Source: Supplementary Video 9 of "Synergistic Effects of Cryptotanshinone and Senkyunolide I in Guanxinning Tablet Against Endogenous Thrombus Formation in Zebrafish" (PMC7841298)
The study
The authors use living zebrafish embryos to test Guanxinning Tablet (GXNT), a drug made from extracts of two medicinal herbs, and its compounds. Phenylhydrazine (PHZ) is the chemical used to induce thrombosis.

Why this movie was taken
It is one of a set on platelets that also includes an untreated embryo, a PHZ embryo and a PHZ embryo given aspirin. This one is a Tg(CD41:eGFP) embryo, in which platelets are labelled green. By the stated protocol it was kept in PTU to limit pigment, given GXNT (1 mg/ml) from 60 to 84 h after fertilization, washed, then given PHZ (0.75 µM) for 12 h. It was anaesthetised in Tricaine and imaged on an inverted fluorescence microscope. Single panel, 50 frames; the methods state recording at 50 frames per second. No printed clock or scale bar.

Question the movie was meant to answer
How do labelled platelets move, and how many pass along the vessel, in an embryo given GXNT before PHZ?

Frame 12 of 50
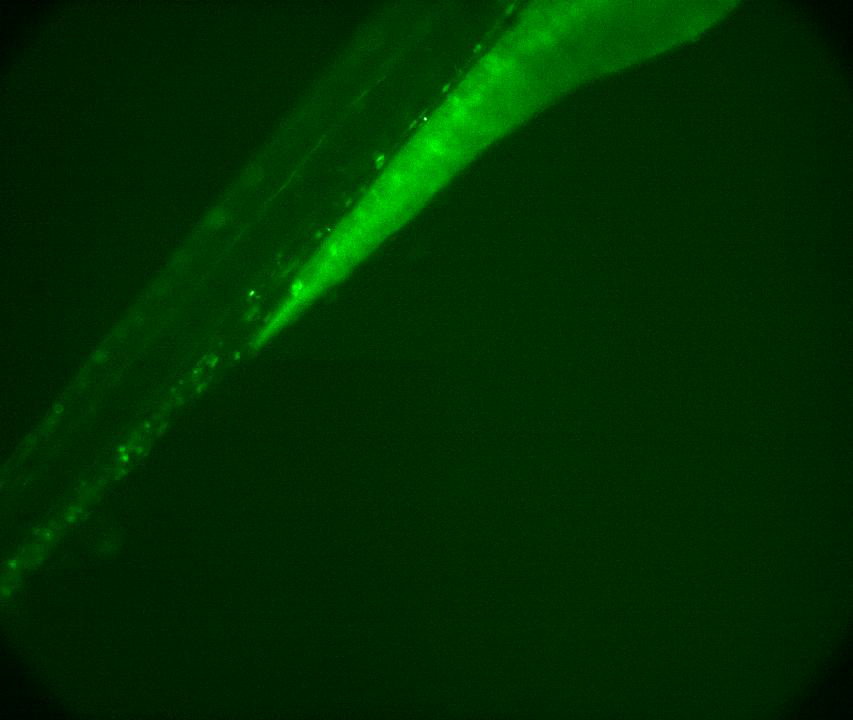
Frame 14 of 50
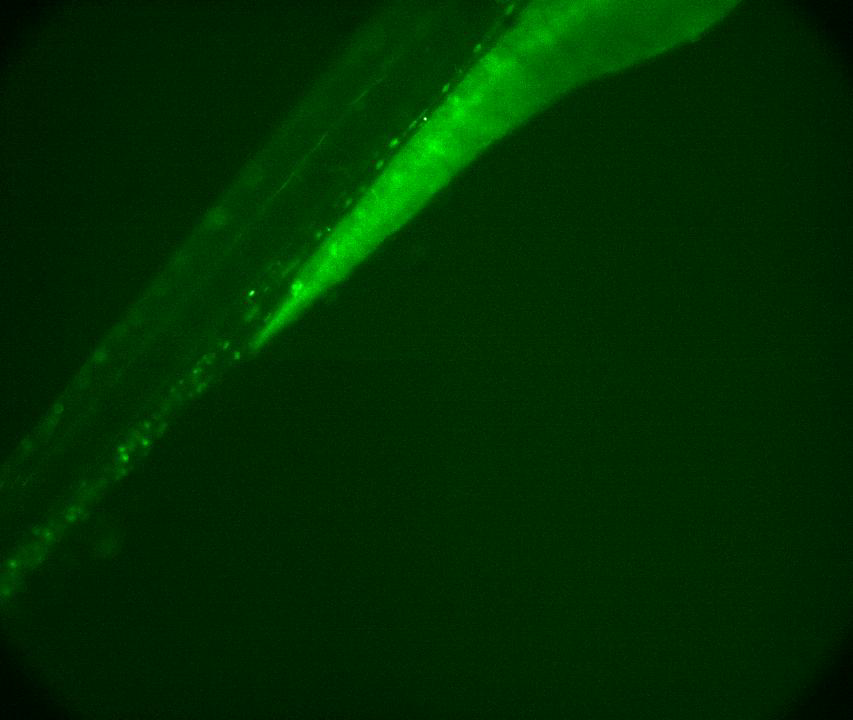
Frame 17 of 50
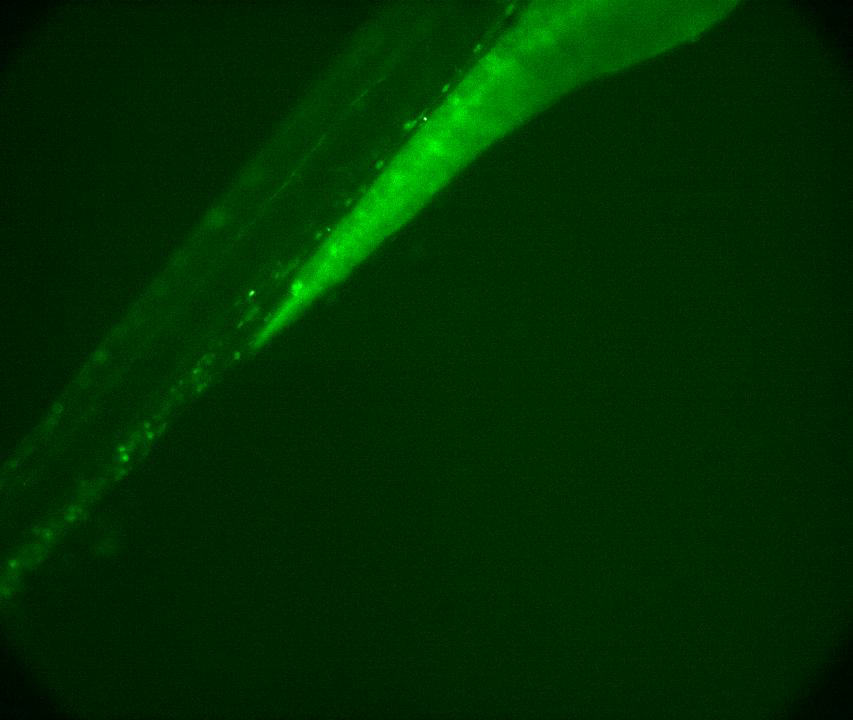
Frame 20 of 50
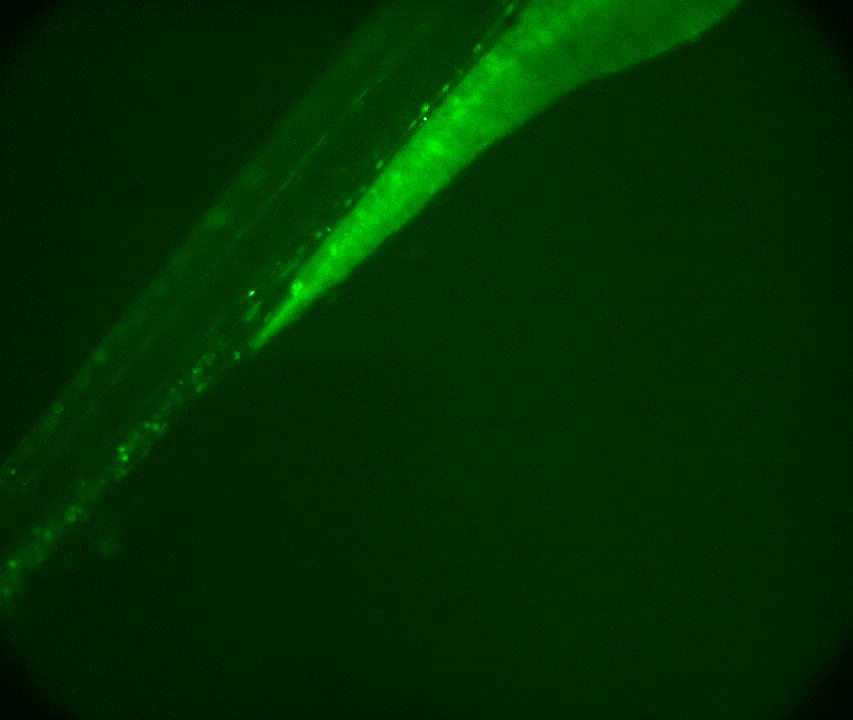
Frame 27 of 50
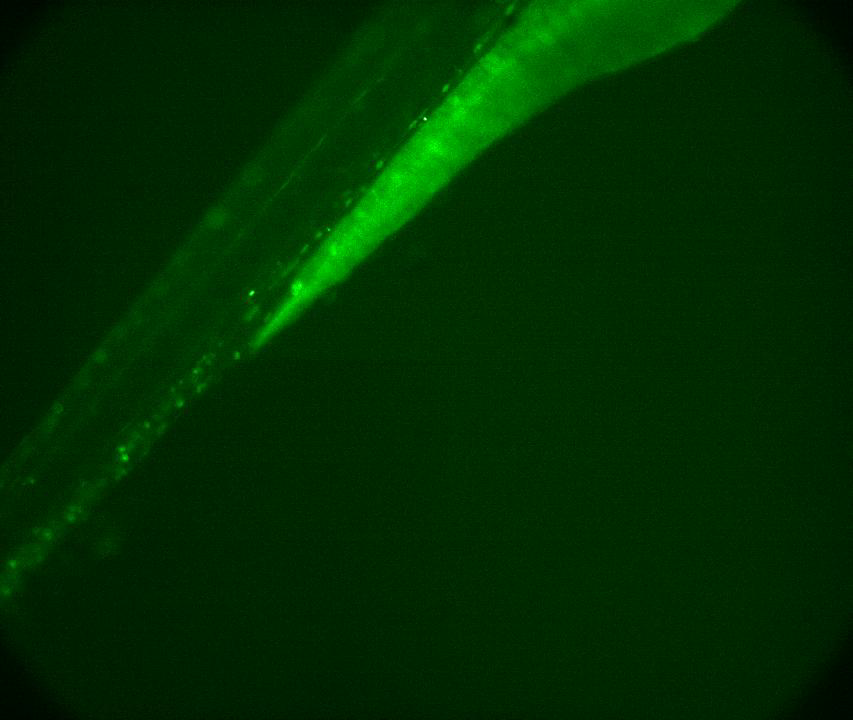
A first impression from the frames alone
The stationary row of labelled cells appears to lie at a different depth from the flowing cells, so it may be outside the vein. Seen: the first venous thrombocyte is crisp in frames 1-3 but soft and rounded by about frames 19-24. The aortic cell is large and soft in frames 29-36 and compact by frames 40-47. Over the same headward stretch, the small stationary cells along the yolk extension keep fairly sharp outlines. Inference: the vessels run out of focus there while the stationary row stays in focus, so many of these cells are probably not attached inside the vein lumen. Known: in other work, CD41:eGFP progenitors have been reported along the pronephric tubules, which run beside this vein. This matters because it weakens the notes' use of repeated passes as evidence against stickiness: the cells may never have touched. A count of immobile cells as trapped platelets would also be inflated.

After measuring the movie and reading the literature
Some still green cells stay sharp beside flow
In the front part of this fish-embryo movie, flowing platelets blur while four of four bright still cells beside the vein stay sharper, which suggests a different depth, but whether those cells lie outside the vein, and what they are, was not tested.

The decisive tests could not be run: there is no z-stack, vessel or kidney marker, or non-transgenic sibling. What follows is about focus and spacing, not proof of where the still cells lie.

I measured each spot's width across the direction of flow, which movement during an exposure does not change. Flowing venous cells widen from about 1.7 px (sigma) at the caudal end to 3-4 px headward, and the aortic cell narrows from 5-6 to 1.5 px going the other way. In the tracked venous cell, peak times area stays roughly constant, as defocus predicts; in the aortic cell it does not.

Of the seven brightest still cells, four of four headward are narrower than nearby flowing cells, and none of three caudal ones is. Pasting real blurred cells beside the row shows the fit would have detected blur. So the observation holds for four cells in one embryo. Several measurements weaken it. Those four cells also widen headward, from 1.6 to 2.5 px. One margin is only 0.2 px, and the most headward cell has no mover level with it. Two elongated still features are as blurred as the flow. In the aspirin embryo two of two headward still cells are narrower than flow, but four of four caudal ones are wider and the whole row is soft. The untreated embryo is mixed.

The same seven cells are nearly evenly spaced, 44-52 px apart, far more regular than random placement. I selected them after viewing; weaker peaks lie between them, and the yolk below has a weak similar period. The aspirin embryo has a comparable row with one gap of 34 px. Intersegmental vessels in videos 6 and 8 are about 50 px apart by eye, so one still cell per segment is plausible but was not tested in this embryo.

My reading is that the vessels tilt out of focus and these four cells lie at another depth (about 75%), probably outside the lumen (about 60%). A cell on the near wall of the vein remains a real alternative. Identity is untested: ventral-stripe pigment cells lead, from a published location and count, yet a red-cell reporter embryo shows no clear matching row. The reader's pronephric progenitors remain possible; I could not retrieve that report.

The source paper does not discuss this in the text and Figure 2 that I read. It counts platelets passing a point, so its plotted numbers should not be inflated by fixed cells. The caution applies to reading still spots, as in Figure 2A, as trapped or circulating platelets.

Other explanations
1. Thrombocytes or progenitors attached to the near wall of the vein, or in niches along it: fits the small depth offset and caudal overlap; even spacing would need a segmental niche. About 30%.
2. CD41 progenitors along the pronephric tubule (first reader): fits location and label; no tubule marker, and a tubule alone does not predict even spacing. About 17%.
3. Another segmental structure (myoseptal, nerve or connective tissue). About 10%.
4. PHZ-trapped platelets: chance lodging does not predict the spacing; video 6 (no PHZ) also has many still cells, so stillness alone is not trapping. The video 8 embryo also had PHZ, so its row does not argue against this. About 10%.
Pigment cells take the remaining 33%. Against them: the LCR embryo in video 4 shows no clear periodic row (different magnification and exposure), and dorsal dashes in video 8 are irregularly spaced, not phase-locked.
5. Measurement artefact (motion blur, yolk gradient, time averaging): not supported; cross-flow widths, injections and single-frame fits agree. Intrinsically smaller still cells are not excluded for single cells, though the caudal still cells are not smaller than the flowing ones.

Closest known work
Nearest opened: PMC6392274 (by keyword). Embryonic iridophores occupy dorsal, ventral and yolk sac stripes; wild-type counts 25.5 ventral and 22.9 dorsal. Same: general location and roughly per-segment number. Differs: not CD41:eGFP, no comparison with flow. Left as new: only the depth comparison with flowing cells (4 of 7 cells, one embryo) and the spacing of a still row in CD41:eGFP movies (video 9, more weakly video 8).
PMC5536324 (opened by keyword): Tg(cd41:EGFP) thrombocyte counts in nephrotic models; no still row described in the passages found.
PMC6422921 (opened by keyword): review; CD41 as an adhesion receptor on HSCs; no tubule passage found.
PMC11986847 and PMC7826895: search openings only; HSC precursor emergence, and thrombocyte binding at laser-injured vein.
The report of CD41:eGFP cells along the pronephros was not retrieved; it is recalled only, so prior publication of this row cannot be excluded.

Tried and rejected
Motion blur as the cause of softening (cross-flow width still grows). Yolk glare sharpening the still cells (injection test). Drift. Fixed camera hot pixels for the two specks: absent at the same pixels in videos 6-8. A depth difference along the whole row: not supported caudally, 0 of 3. 'The still row shows no headward blur': dropped, since the four headward cells widen from 1.6 to 2.5. Phase-locking of dorsal and ventral dashes in video 8: not demonstrated. LCR embryos as autofluorescence control: inconclusive. One long fit on videos 6 and 8 gave no output and was redone on sampled frames.

